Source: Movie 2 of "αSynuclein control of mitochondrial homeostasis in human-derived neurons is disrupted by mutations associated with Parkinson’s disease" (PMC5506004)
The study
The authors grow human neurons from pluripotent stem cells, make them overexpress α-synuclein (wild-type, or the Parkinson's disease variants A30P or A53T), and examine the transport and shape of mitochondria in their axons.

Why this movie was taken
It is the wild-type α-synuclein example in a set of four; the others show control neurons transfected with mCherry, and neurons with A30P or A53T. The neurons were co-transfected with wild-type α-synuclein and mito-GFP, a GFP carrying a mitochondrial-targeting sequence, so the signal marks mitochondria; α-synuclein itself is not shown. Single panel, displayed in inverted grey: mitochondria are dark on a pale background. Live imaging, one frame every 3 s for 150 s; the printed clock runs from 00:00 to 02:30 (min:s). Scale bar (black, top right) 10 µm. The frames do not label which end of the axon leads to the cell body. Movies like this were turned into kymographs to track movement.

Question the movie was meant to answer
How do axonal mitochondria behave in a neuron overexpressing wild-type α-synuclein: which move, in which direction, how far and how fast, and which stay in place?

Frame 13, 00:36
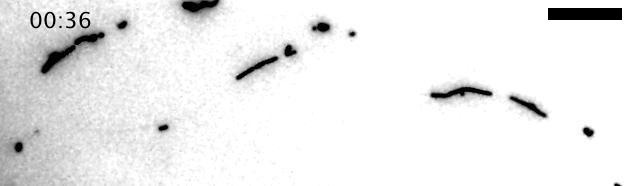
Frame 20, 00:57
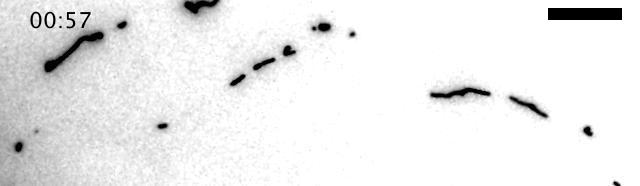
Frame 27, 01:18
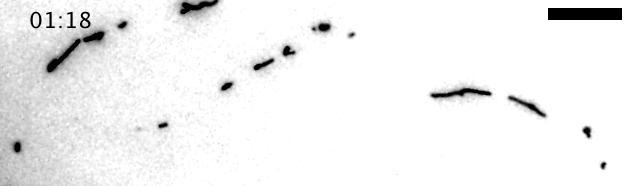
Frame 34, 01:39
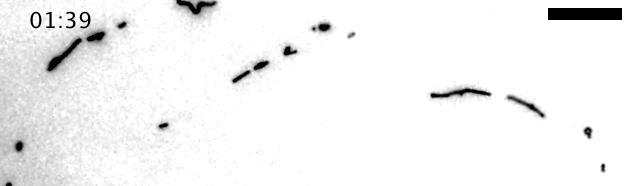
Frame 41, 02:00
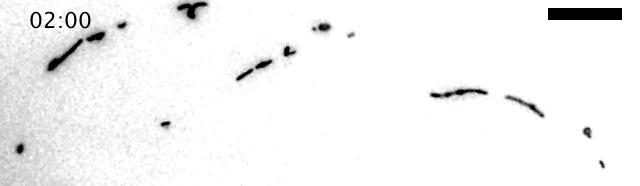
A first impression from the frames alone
A fast small particle may reach the middle mitochondrion just as that mitochondrion reverses. Seen: the dim particle runs away from the haze at about 0.8 µm/s, passes the rod by 01:24, and is then lost while heading roughly toward the rear of the middle member. That rear lies about 6-7 µm farther on. At the same speed the particle would arrive at about 01:32. Between 01:30 and 01:36 the middle member, which had crept toward the haze for over 30 s, stretches and reverses in the particle's direction of travel. Known: moving mitochondria can make brief contact or fusion with resident ones. Inference: an arriving mitochondrion may bump, fuse with, or pass motors to a resident and switch its direction. The particle is not seen between 01:24 and the reversal, so this may be coincidence.

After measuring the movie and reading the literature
A mitochondrion's sudden reversal is probably self-driven
A faint fast particle was heading towards a mitochondrion shortly before that mitochondrion snapped back, but the particle is never seen on the last stretch, and the same mitochondrion made three smaller snap-backs with no particle near, so a collision is probably not the cause.

The arrival that this finding needs is not seen: one approach, no visible contact. A gain of signal by the resident, the other needed test, cannot be made because the resident is saturated. A rate of reversals after many arrivals cannot be measured from this single event.

What is seen is this. A small, dim mitochondrion ran away from the hazy side, presumably the cell body, past a nearly stationary rod at about 0.85 µm/s. A faint track joins the rod to the middle pair. The nearer member of that pair had crept toward the haze for about 30 s, then snapped back, its rear moving 2.29 µm in 3 s at frame 33. At constant speed the two would have met near frame 31.5. The first reader's timing is right.

After frame 29 the particle disappears. Its own image pasted into frames 30 and 31 is always found, while the real corridor holds only noise. Strong blur, or dimming with blur, would hide it. It may have turned back to the rod: the rod's largest two-frame rise comes at frames 30-31 and a lobe grows on it, and the particle had apparently reversed once before. But the rise is only 1.5 SD, about half what docking predicts, and the reference objects disagree. Loss of focus is at least as likely.

The member made four forward jumps in the movie. Three had no particle in the corridor, in frames where a pasted one was found 15 of 15 times. The member was shorter while creeping and longer after the snap; mitochondria in other cells that retract on retrograde runs ended every retraction with a reversal or pause (33 of 33). Recoil is possible, but the sister was still shortening during the snap and no bridge is visible.

Evidence for the reader's view remains. The step that followed the particle is by far the largest; a random three-frame window would catch one that large only 6% of the time, though any jump of 0.3 µm or more 25%.

In the other movies, the one clear encounter goes against it: the A30P resident turned before contact and moved opposite to the mover. A control mitochondrion stepped out and back with no arrival visible.

Fig. 2C already prints this reversal; the passages searched do not discuss encounters, and Fig. S4 has no time course. Contact between moving and stationary axonal mitochondria is documented. Verdict: sequence partly confirmed, arrival not shown, cause untested and about 10% likely.

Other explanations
R1, the particle arrived and triggered the switch: about 10%. For: path, timing, speed, direction, size of the step. Against: undetected in both frames where an unblurred copy is always found. Merger untestable (saturation).
R4, elastic recoil: about 25% (inside the best explanation). For: the sister's far end drew in from 10.81 to 9.73 µm and recovered to 10.74 at f37. Against: the sister was still shortening at f32-33, as the member snapped back; no bridge in the gap (minimum 3-16 grey levels in f25-32).
Fate of the particle (a separate question). R2, it turned back or docked at the rod, about 40%. For: rod signal rises by about 1,080 at f30-31, the largest two-frame rise of 35 tested (particle about 2,100); the rod's lower lobe grows (below-minus-above 4.3 ± 3.2 in f21-29, 9.9 ± 3.2 in f30-36, 14.1 ± 4.8 in f37-51); the same dim particle apparently reversed before, x=59 to 36 by f12, paused to f20, then back. Against: the rise is only 1.5 SD of the scan (703), smaller rises are at neighbouring frames, half the expected signal, rod saturated; of two usable references one shows a step in the ratio (0.82 to 1.00), the other none (0.87 to 0.84), and a third changes too, but is itself fading. R3, lost from focus, dimmed or sped up, about 45-50%: fits the lack of any later sighting. The rest is R1.
R5, stage or display artefact: rejected for the movement.

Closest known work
PMC6013701 (opened, passages), nearest for the reversal: rod-like mitochondria in Xenopus melanophores, about 80% retract on retrograde runs, and retraction ended with reversions or pauses in 33 of 33 events. Same: a shortening mitochondrion that then reverses. Differs: cell type, no passing mover.
PMC4705540 (opened, passages), nearest for contact: Drosophila axons, 27 of 35 fusion/fission events joined stationary and moving mitochondria. Same: movers meet residents. Differs: contact seen; passages read do not report that it reverses a resident.
PMC10662051 (opened, passages): vesicles with dynein and kinesin-3 reverse without regulators; in vitro, not mitochondria.
PMC13131547 (abstract only): model of mitochondrial collisions and jams.
Liu et al. 2009, mitochondrial 'kiss-and-run' (PMC2771091): not available, known only from a reference list; what it reports about motility is unchecked.
Left as new: only the untested idea that an arrival flips a resident's direction.

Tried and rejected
Member's integrated mito-GFP before and after: unusable, saturated and area changes with stretch. Rod photometry as proof of docking: suggestive only. Stage jump: rejected. Search for the particle in f30-51: nothing above 14.9 in the area searched, against 30-51 when visible. Movie 3 as precedent: rejected. Bridge between member and sister: none at this display range. Automatic step counts in the other movies (13, 9 and 12 steps of at least 0.6 µm) include movers and linking errors, so were not used as reversal rates.

